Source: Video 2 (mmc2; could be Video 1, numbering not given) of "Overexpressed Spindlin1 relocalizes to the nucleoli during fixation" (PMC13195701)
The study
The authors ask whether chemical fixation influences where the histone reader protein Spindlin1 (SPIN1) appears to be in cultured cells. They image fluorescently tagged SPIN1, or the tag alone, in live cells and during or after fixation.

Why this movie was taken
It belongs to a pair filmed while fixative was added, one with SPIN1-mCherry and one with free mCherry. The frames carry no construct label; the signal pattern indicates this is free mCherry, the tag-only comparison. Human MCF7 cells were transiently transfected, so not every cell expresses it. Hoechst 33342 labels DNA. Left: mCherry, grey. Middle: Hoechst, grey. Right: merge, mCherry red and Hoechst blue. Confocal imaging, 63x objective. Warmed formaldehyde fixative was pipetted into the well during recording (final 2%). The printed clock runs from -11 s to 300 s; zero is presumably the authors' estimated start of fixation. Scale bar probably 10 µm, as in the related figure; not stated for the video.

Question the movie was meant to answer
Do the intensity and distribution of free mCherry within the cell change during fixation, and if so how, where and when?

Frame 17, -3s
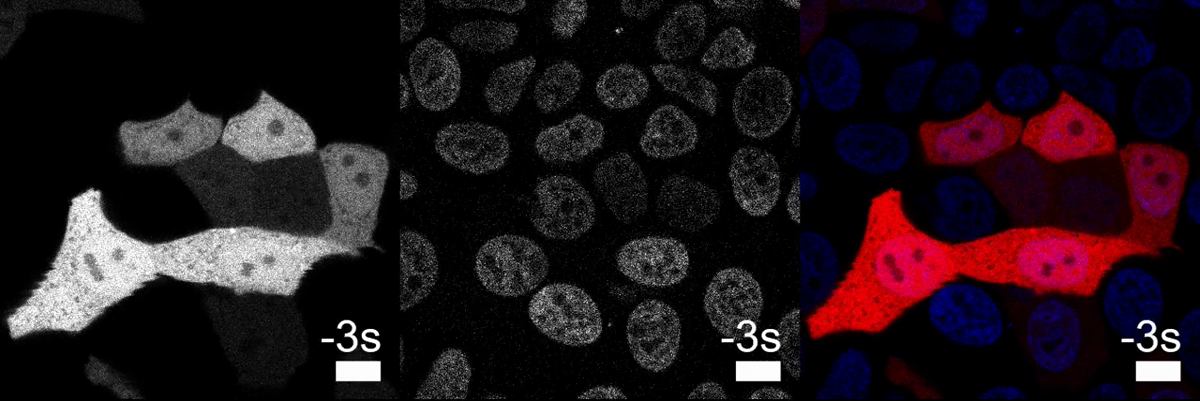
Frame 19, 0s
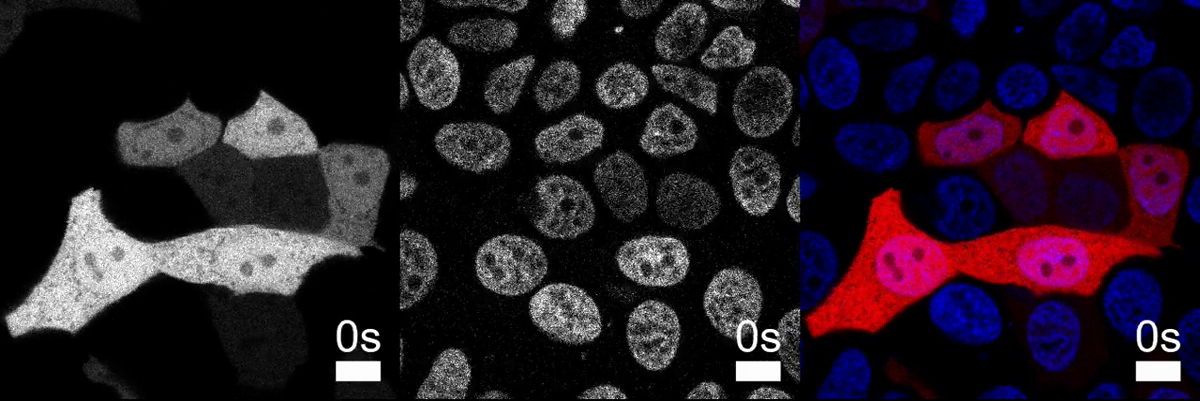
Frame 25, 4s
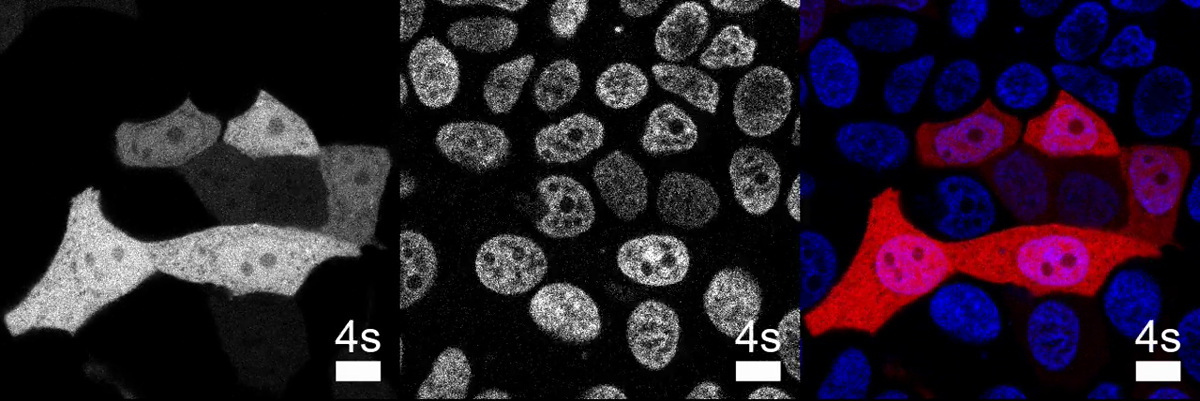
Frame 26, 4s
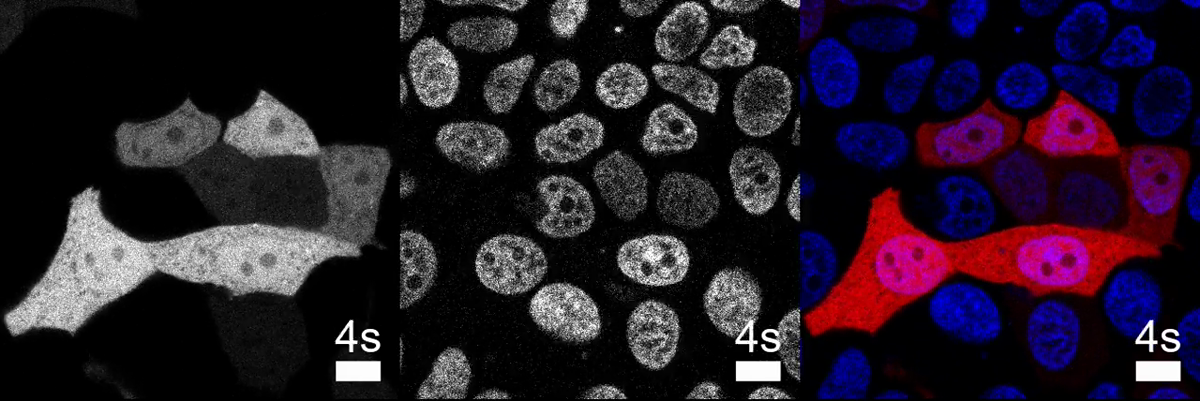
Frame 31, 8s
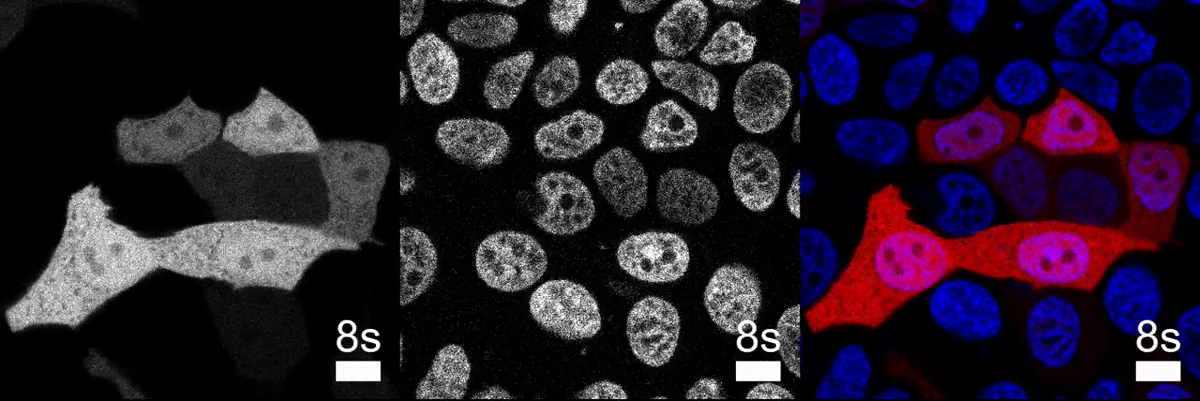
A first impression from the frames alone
Hoechst rises about 4.5-fold in roughly 15 s, starting before the printed time zero. Frames: all nuclei brighten from the -3 s scan and level off by 8-12 s, with later-scanned nuclei further ahead in the -3 s scan. DNA content cannot change this fast. The companion movie is noted to repeat the rise. Inference: the fixative contacts cells before the nominal zero, and the dye signal could serve as an internal clock for fixative arrival. Possible mechanisms are sudden dye entry through an altered membrane, failure of dye efflux pumps (MCF7 variants can express ABCG2, known from other work), or altered dye fluorescence or binding.

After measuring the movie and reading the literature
DNA dye brightens within seconds of adding fixative
When formaldehyde is added to living cells stained with a blue DNA dye, all 54 nuclei measured in two movies brighten more than three-fold on screen within about 15 seconds; the authors had noticed this jump and used it to set the zero of their clock.

The cause was not tested: no medium-only addition, dye-free fixative or pump inhibitor was filmed. What follows is firm on the brightening and tentative on the biology.

Hoechst 33342 normally enters viable cells slowly, over about 20 minutes in lung cancer lines, while dead cells stain in under a minute (Morgan 1989). These MCF7 cells had 15 minutes in the dye before warm formaldehyde was added, with no stated removal.

The first reader's observation is right. Forty of 40 nuclei in this movie and 14 of 14 in the companion rose above both earlier scans at -3 s, passed three times baseline by the plateau and stayed above twice baseline to the end. The median course here was 1.5-, 3.1-, 4.0-, 4.8- and 5.2-fold over five scans. In the -3 s scan, later rows are further ahead in both movies, so the change progresses during that scan.

Higher detector gain is unlikely: variance over mean stays near 11, whereas artificially amplifying the early scans three-fold pushes it above 30. A laser change is not excluded by that test, only made unlikely by the gradient and the repeat. Size is less secure: if dark levels were clipped, the true rise could be about 3- to 3.6-fold. One edge nucleus lagged, and later drift differs between movies. Expressing nuclei rose slightly but not significantly less.

Loss of the cell's barrier to dye is the best guess, because the rise takes seconds although free dye should have been diluted. Pump failure alone fits poorly, since efflux block elsewhere acted over about 20 minutes. A change in dye brightness or binding remains open. Two results point the other way: propidium iodide did not enter within 2 minutes in glutaraldehyde-containing fixatives (formaldehyde alone not listed), and Fig. 4B shows no obvious Hoechst jump after ATP block and PFA, though display may be adjusted. Hoechst reached half-rise before mCherry half-fall in 10 of 10 expressing nuclei here but 5 of 7 in the companion.

The clock idea is not new. The Methods say fixation start was set to the frame in which Hoechst markedly increased. Onset before zero follows from that definition. Figure 1 plots only mCherry, so size and time course remain unreported in what I read. In practice, the -3 s scan already shows the response and is not a clean prefixation reference. The deciding experiment adds warm medium alone, and fixative after washing out the dye.

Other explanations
1. Brighter dye or more binding sites without extra dye (pH, salt, chromatin): about 23%. For: Hoechst emission is pH- and environment-dependent (PMC7674423). Against: no direct evidence; blue autofluorescence did not increase with aldehydes.
2. Efflux pump failure as sole cause: about 10%. For: Hoechst is a pump substrate. Against: verapamil in resistant cells raised dye only at the ordinary uptake rate over about 20 min; no obvious Hoechst jump after ATP block in Fig. 4B, display caveat.
3. Mixing, temperature or membrane potential: about 10%. Not excluded; no medium-only control.
4. Gain, laser or display change: about 4%. Gain and display scaling argued against by variance/mean with a synthetic positive control and the within-scan gradient in two movies. A laser-power ramp is not excluded by that test; no metadata.
5. Focus as main cause: about 3%. Focus and line-jitter disturbances are visible and add spread, but 54 of 54 nuclei stay above 2x to the end.

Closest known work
Nearest: PMC13195701 (source, opened), which states and uses the rise. Left over: its size, time course and sub-scan onset.
PMC2247179 (Morgan 1989, opened): Hoechst 33342 stains non-viable cells in under 1 min, viable cells over about 20 min; same barrier idea, but flow cytometry of lung cancer lines, no formaldehyde time course.
PMC6288139 (Huebinger 2018, opened): fluorescent-protein loss within 1 min of aldehyde; no propidium iodide entry in 2 min with glutaraldehyde mixes; Hoechst only after fixation.
PMC5156526 (Teves 2016, opened at keywords): on-stage formaldehyde changes Halo-Sox2 within 10 s; no Hoechst rise in passages read.
PMC7674423 (opened at keywords): pH-dependent Hoechst fluorescence and passive entry, bacteria.
PMC9817179, PMC2645674 (opened at keywords): fixation artefacts, no Hoechst rise found. PMC11468280 opened, no keyword match.
PMC7948979 (abstract only): calcium-stimulated Hoechst 33258 uptake.

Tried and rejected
Gain or display scaling (variance/mean with synthetic gain control). Bleed from mCherry (non-expressing nuclei rise at least as much). Video duplicates (80 scans counted). Fixative front crossing the field: no consistent left-right gradient (main -0.14 at 0 s, near nil at -3 s; companion nil); vertical travel cannot be separated from scan order. Line jitter as an independent pipetting time stamp: ragged edges visible in the -3 s scan, but the automatic measure is too noise-sensitive. Two scripts failed and were rerun.

